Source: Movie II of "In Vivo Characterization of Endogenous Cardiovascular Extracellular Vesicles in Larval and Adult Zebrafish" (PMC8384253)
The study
The authors use transgenic zebrafish with membrane-tethered fluorophores to test whether extracellular vesicles (EVs) released by cells can be labelled, filmed and extracted in living larvae and adults.

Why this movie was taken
It is part of the first test of the labelling approach. The fish is most likely a live, anaesthetised Tg(actb2:HRAS-EGFP) larva at 3 days post-fertilization, uninjured. A near-ubiquitous promoter drives prenylated GFP (green), tethered to the inner leaflet of the plasma membrane. The opening overview carries labels and dashed outlines: ventricle and atrium (white), bulbus arteriosus (orange), pericardial wall (magenta); scale bar 50 µm. The pericardial space is the fluid-filled extracellular space around the beating heart. A later view is at higher magnification; scale bar 5 µm. A clock in seconds is printed; it reads 0.00 s in the first frame and 3.28 s in the last, and may restart between views.

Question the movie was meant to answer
Is any GFP-labelled material visible in the pericardial space outside the tissues, and if so, how does it behave over time?

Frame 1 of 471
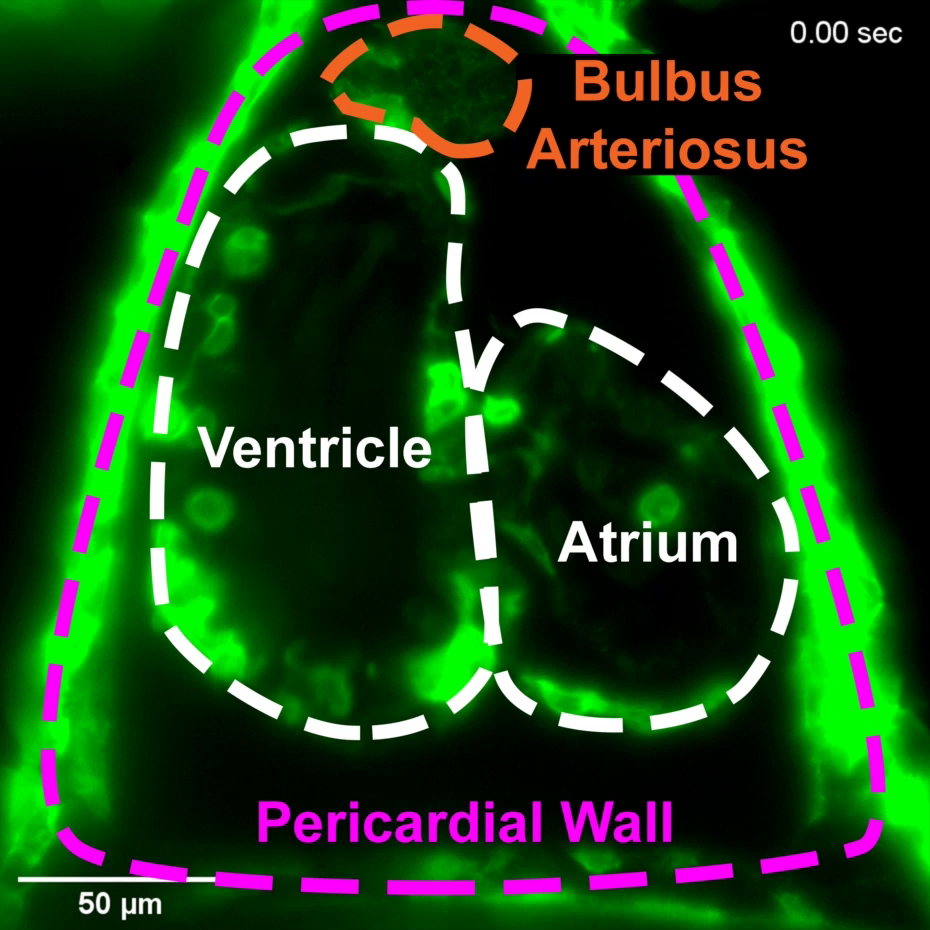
This is the two-chambered heart of a zebrafish larva, probably 3 days old, beating inside the fluid-filled pericardial sac. The atrium fills with venous blood and pumps it into the ventricle, which ejects it through the elastic bulbus arteriosus toward the gills and body. Each beat also changes the chambers' volume and so should stir the surrounding pericardial fluid. Prenylated GFP sits on the inner leaflet of the plasma membrane in nearly every cell, so a vesicle budding from a cell surface should carry GFP away with it. The experiment asks whether such labelled material exists in the pericardial fluid and how it moves.

At this instant the reporter is strong in the pericardial wall and in parts of the chamber walls, especially near the atrioventricular junction and the end of the ventricle away from the bulbus. Rounded cells about 10 µm across, outlined by their labelled membranes, lie within both chambers. They could be blood cells or cells of the chamber wall, and only motion would tell, because blood cells should be carried away while wall cells should return to the same place. The pericardial space looks almost empty, with no distinct particles. That does not rule out EVs, which are much smaller and dimmer than cells and could be lost at this magnification. One frame cannot establish the phase of the heartbeat.

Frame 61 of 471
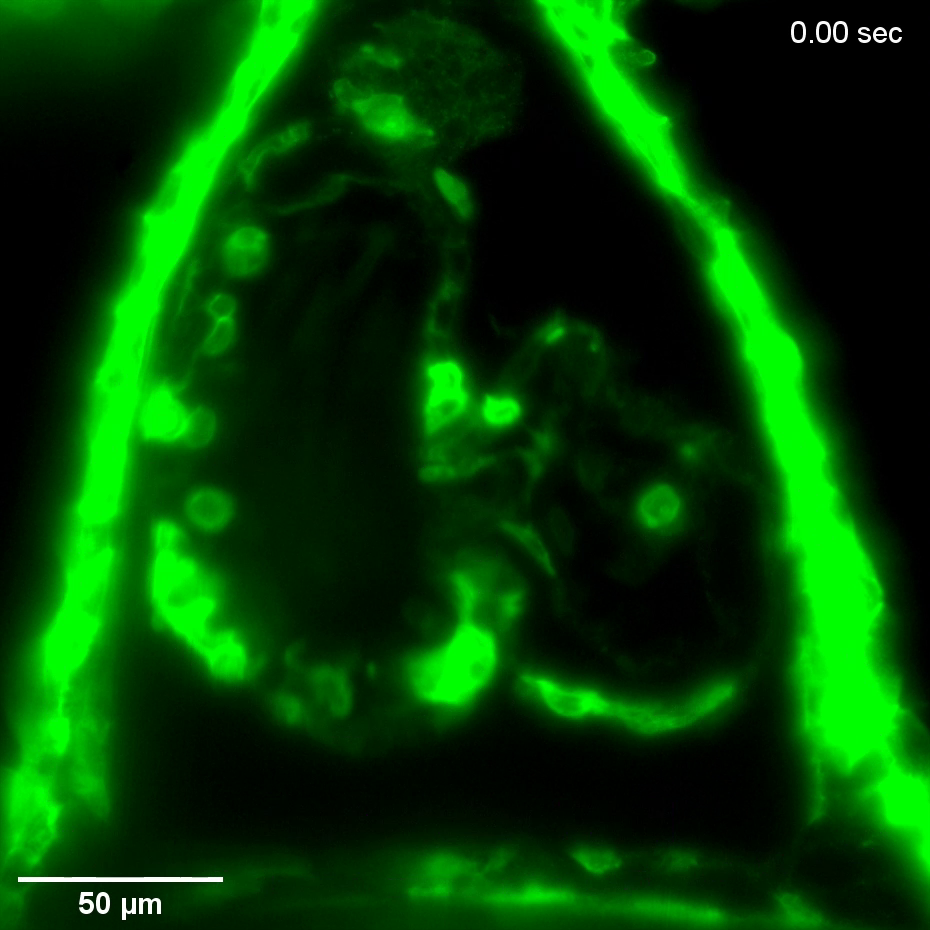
The heart has not moved on: the clock still reads 0.00 s and every cell keeps its place, so this is the same instant of the beat with the outlines removed, and the lack of motion does not mean the heart has stopped.

The uncovered tissue shows that membrane GFP varies greatly between cells. Single cells or small groups are intense at the atrioventricular junction and at the ventricular apex, while the neighbouring walls are faint, probably because the transgene is expressed unevenly, with focal depth and membrane overlap adding to the difference. EVs from dim cells might therefore carry less GFP and be missed. Fine labelled strands between the chambers are probably atrioventricular canal or valve tissue. Several rounded cells lie close along the outer ventricular wall, so some may be wall-associated rather than free blood cells.

The pericardial fluid still shows no distinct particles, so EV release and transport remain untested.

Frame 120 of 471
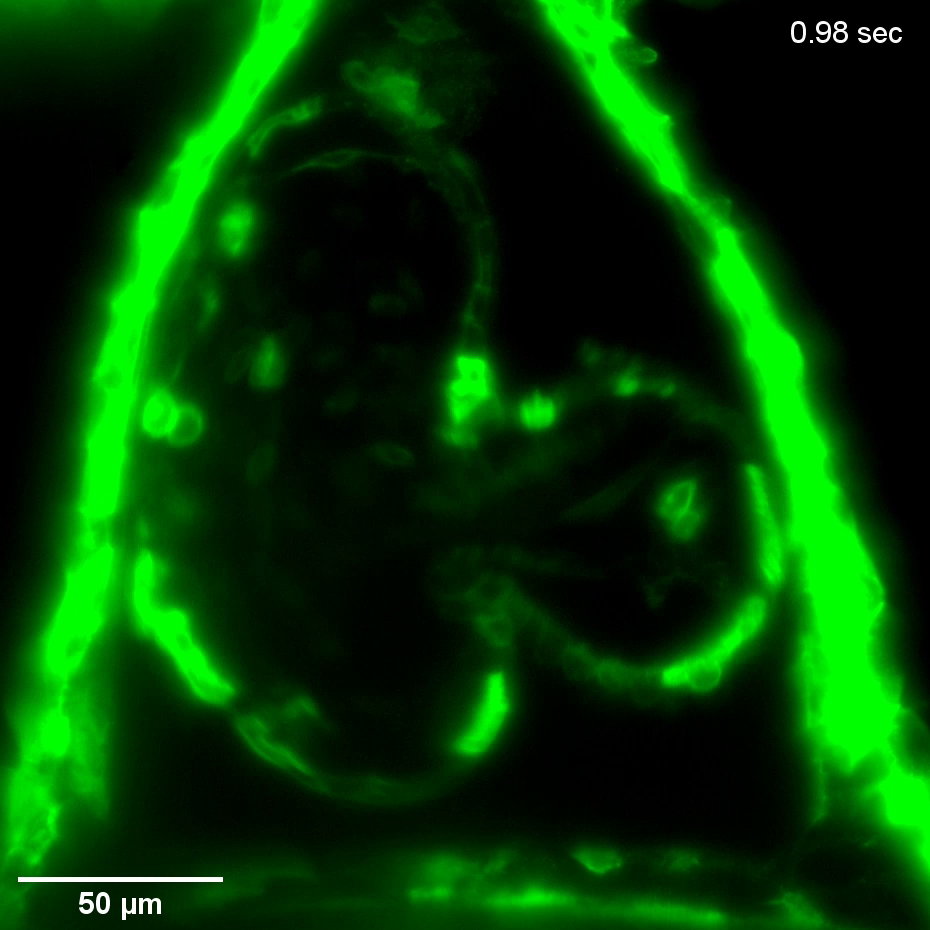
The heart is beating once every 0.26–0.27 s, and its walls are driving repeated cycles of filling and ejection. The ventricle is full at 0.18–0.20 s, is small again by 0.32 s, and repeats this through 0.98 s, where it ends wide open, its wall thinned and the atrioventricular passage open. Its shape at 0.80 s almost matches that at 0.00 s, three beats earlier. The bright apical cells thicken when the wall shortens and flatten when it is stretched. The bulbus is larger when the ventricle is small, as expected of an elastic reservoir receiving ejected blood.

Most of the rounded cells return to the same places beat after beat, so they are probably attached to the walls; the faint oval outlines now in the ventricular lumen are better candidates for blood cells.

The pericardial fluid does hold free labelled particles. Specks about 1 µm wide flash up, mostly for a single 0.02 s exposure, in the pocket between bulbus, ventricle, atrial roof and pericardial wall, for example at 0.18, 0.28, 0.40, 0.52, 0.68 and 0.80 s, several of them 9–14 µm from any tissue. Two are present at once at 0.78 s. Some are drawn out into short streaks, notably at 0.18 and 0.68 s, when the walls move fast. Such brief visits fit EVs carried by beat-driven flow through a thin focal plane, although their identity as EVs and their sources are not shown.

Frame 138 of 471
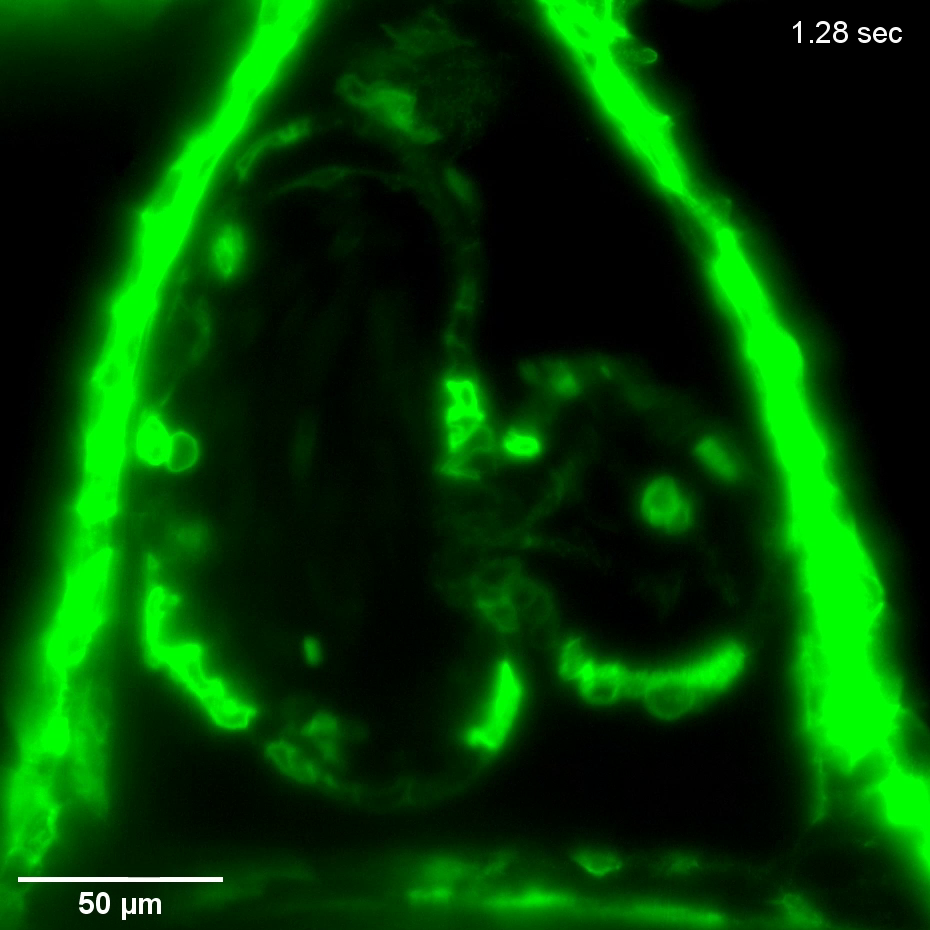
The heart completes one full beat here, and its chambers contract in turn. The atrium finishes shrinking at about 1.00 s, topping up an already wide ventricle. The ventricle then does most of its emptying by 1.08–1.12 s, its apex shortening by about 20 µm, while the bulbus swells and the atrium refills. At 1.18–1.20 s, with the bulbus already recoiling and the ventricular apex lengthening again, the ventricular wall facing the atrium and the junction cells swing inward; this late movement is therefore not the main ejection and probably reflects relaxation and the start of atrial contraction. By 1.22 s the ventricle is refilling through the atrioventricular passage, and by 1.28 s the atrium has contracted again. This order fits an electrical wave delayed at the canal, known from other work. The heart's shape at 1.28 s almost repeats that at 1.02 s, so this beat lasts about 0.26 s.

Rounded cells beside the ventricle reappear as its wall shortens, supporting attachment; they bulge toward the lumen from inside the thin outer wall line, so they may be inner muscle cells. A bright body, roughly 4 by 7 µm, in the ventricular lumen was absent at the same phase one beat earlier, so blood flow probably carried it in. It is too large for a typical EV.

A free particle about 1 µm wide can be followed in the pericardial fluid from 1.00 to 1.04 s. It lies about 13 µm from the nearest tissue and moves 1–2 µm in each 0.02 s, then leaves the focal plane, which is the behaviour expected of an EV adrift in moving fluid.

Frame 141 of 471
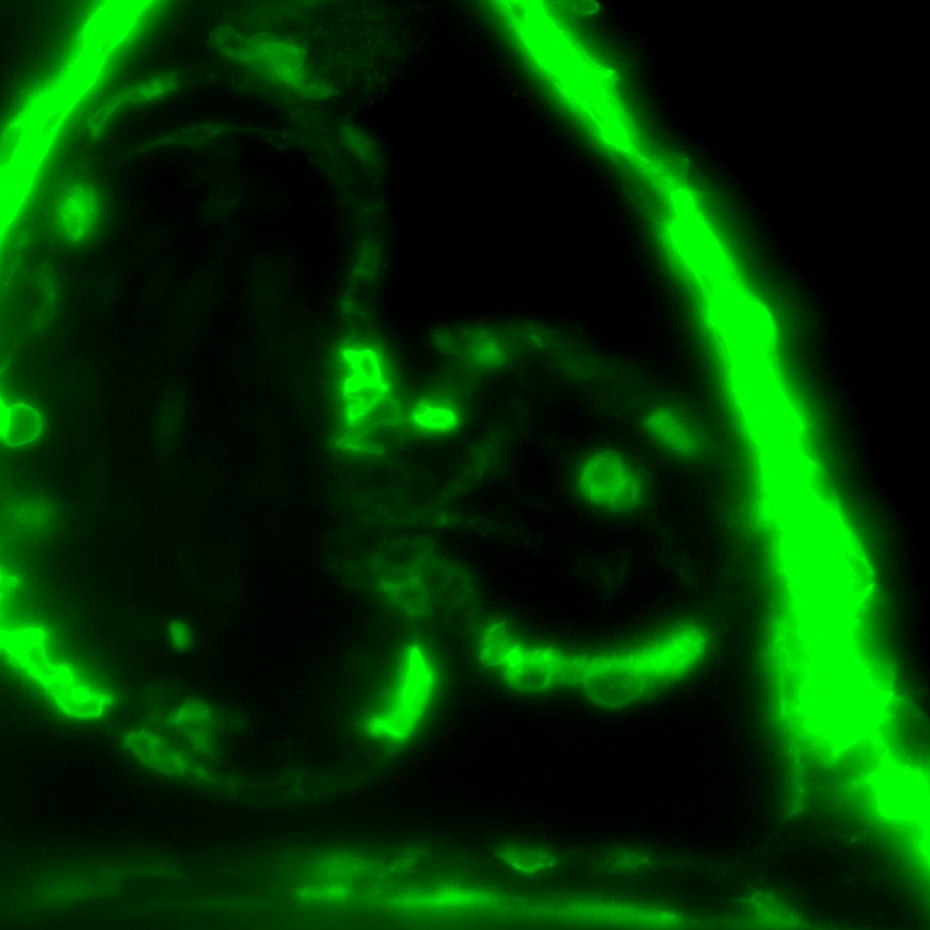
The heart is held at the same instant, just after atrial contraction with the ventricle full. The chambers only look bigger because the view is being enlarged, unevenly enough to broaden cells artificially. The body in the ventricular lumen and the cells along both walls keep the same positions relative to one another, so neither blood flow nor contraction has advanced.

Two pockets of pericardial fluid remain in view: one between the atrium, the ventricular apex and the pericardial wall, and a larger one on the bulbus side, above the atrial roof. Labelled cells face this fluid on all sides, including the intense patch of atrial wall and the rounded cells bulging from its outer surface. Any GFP-carrying vesicles there could therefore come from heart or pericardial cells, and location alone would not identify their source. No distinct particle is evident in either pocket at this instant. Submicron EVs might be easier to see at higher magnification.

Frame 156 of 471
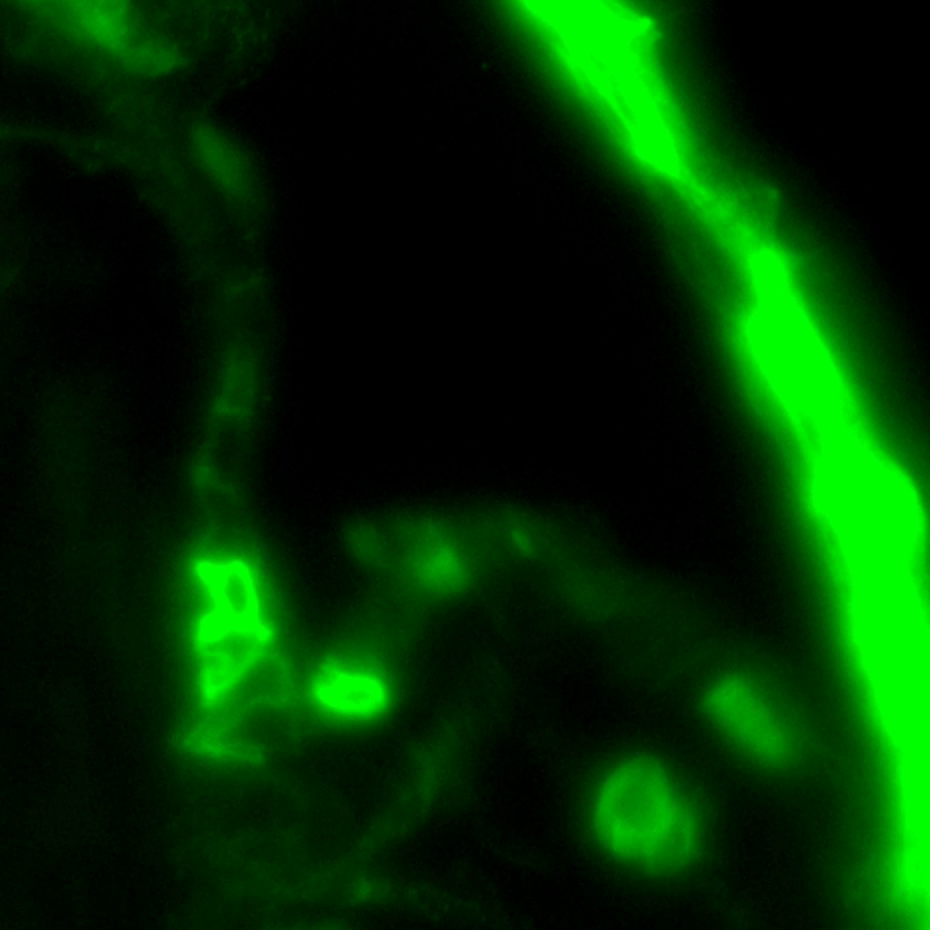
The heart is still held at the same instant, with the ventricle full: the cells of the atrioventricular junction, the atrium and the ventricular wall keep their arrangement while the view closes in. The pericardial fluid being approached is the larger pocket on the bulbus side, bounded by the ventricle, the atrial roof and the pericardial wall.

The tissues facing this pocket differ greatly in membrane GFP. The pericardial wall is intense, while the stretched ventricular wall is thin and dim, with faint cell borders, and the atrial roof is dimmer still. If each cell shed equally, the pericardial wall would probably give the brightest EVs.

One or two barely detectable specks lie in the fluid, but with time frozen they cannot be told from noise. Movement through the fluid across successive beats would be the test.

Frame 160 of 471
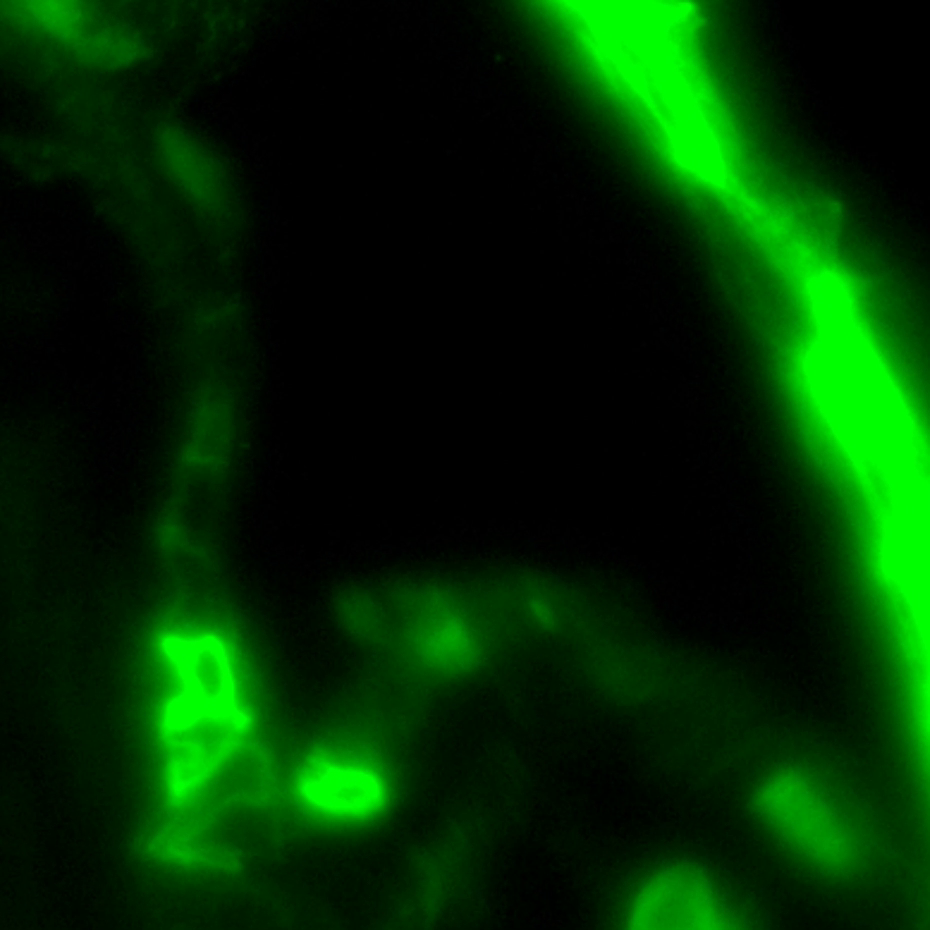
The heart is still held just after atrial contraction, so no beat, fluid flow or vesicle release is shown here. The junction cells, the atrial roof, the ventricular wall and the pericardial wall all spread apart by the same proportion, as expected from enlargement alone, and the atrium is simply leaving the view.

Two faint specks can now be followed through the enlargement: one in the fluid near the pericardial wall, the other just outside the ventricular wall. Each keeps its place relative to the neighbouring tissue. That makes them part of the recorded image rather than passing flicker, but because this is one exposure enlarged, it cannot separate a GFP-carrying vesicle from camera noise. If they are real, the one beside the ventricle could be either free in the fluid or still attached to a surface cell. Only renewed beating would tell: an attached particle should follow the wall, while a free one should drift with the fluid.

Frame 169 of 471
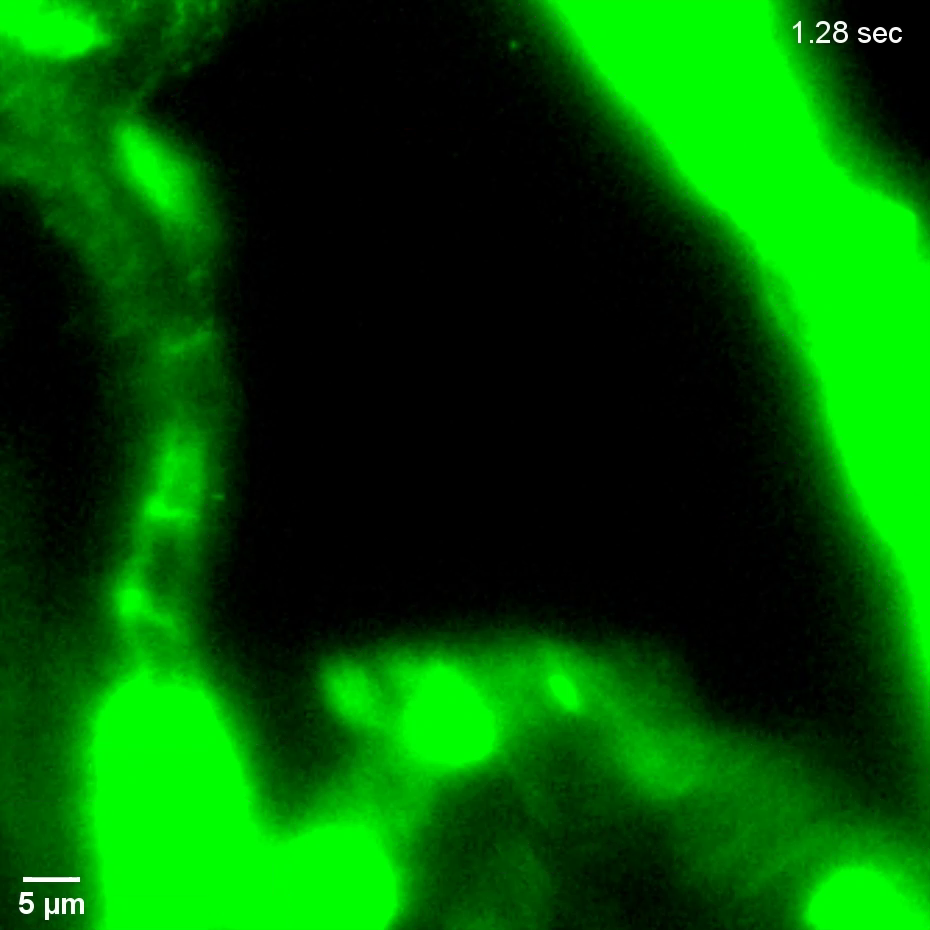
The heart is still held at 1.28 s, just after atrial contraction. The cells have not made more GFP: the display has been brightened so that weak signal shows, at the cost of saturating the pericardial wall and the junction cells.

The dim tissue turns out to be labelled too. Ventricular wall cells now show clear borders and the atrial roof is continuous, so expression is uneven but widespread, and these cells could also shed labelled membrane.

The two specks hold their places and stand out more clearly from the dark fluid, which makes noise less likely. Each appears 1 µm across or less, far smaller than any cell here, and blur would make a smaller EV look this size. The one by the pericardial wall lies a few micrometres from it, probably free; the other sits so close to the ventricular surface that it could be tethered. Being much fainter than the tissue, as expected of a tiny patch of membrane, explains why they were missed earlier. Their motion is still untested.

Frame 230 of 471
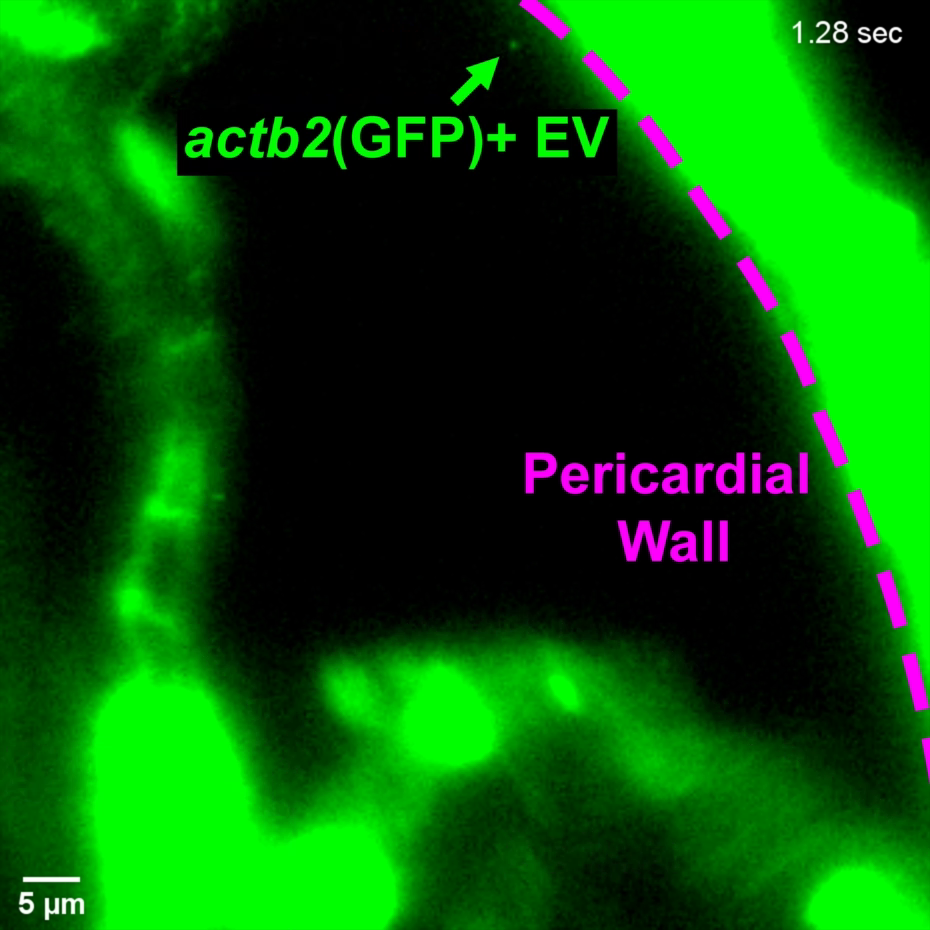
The heart is still held at 1.28 s, so no cell has moved and no vesicle has been released or carried along. The authors' outlines confirm that the ventricle, atrium and pericardial wall enclose this fluid, and add the bulbus arteriosus, which also borders it and is another possible source of vesicles.

The authors identify the speck about 3–4 µm from the pericardial wall as a GFP-positive EV. If so, a labelled cell probably shed it by outward budding, which would keep the prenylated GFP on the inner face of the vesicle membrane, or released it after internalising labelled membrane. Nearness to the brightly labelled pericardial wall does not make that wall its source, since moving fluid could have brought it from elsewhere.

The second speck remains unmarked, right at the ventricular outline, where attachment cannot be excluded. The marked speck is therefore the cleaner candidate, but drift through the fluid has yet to be shown.

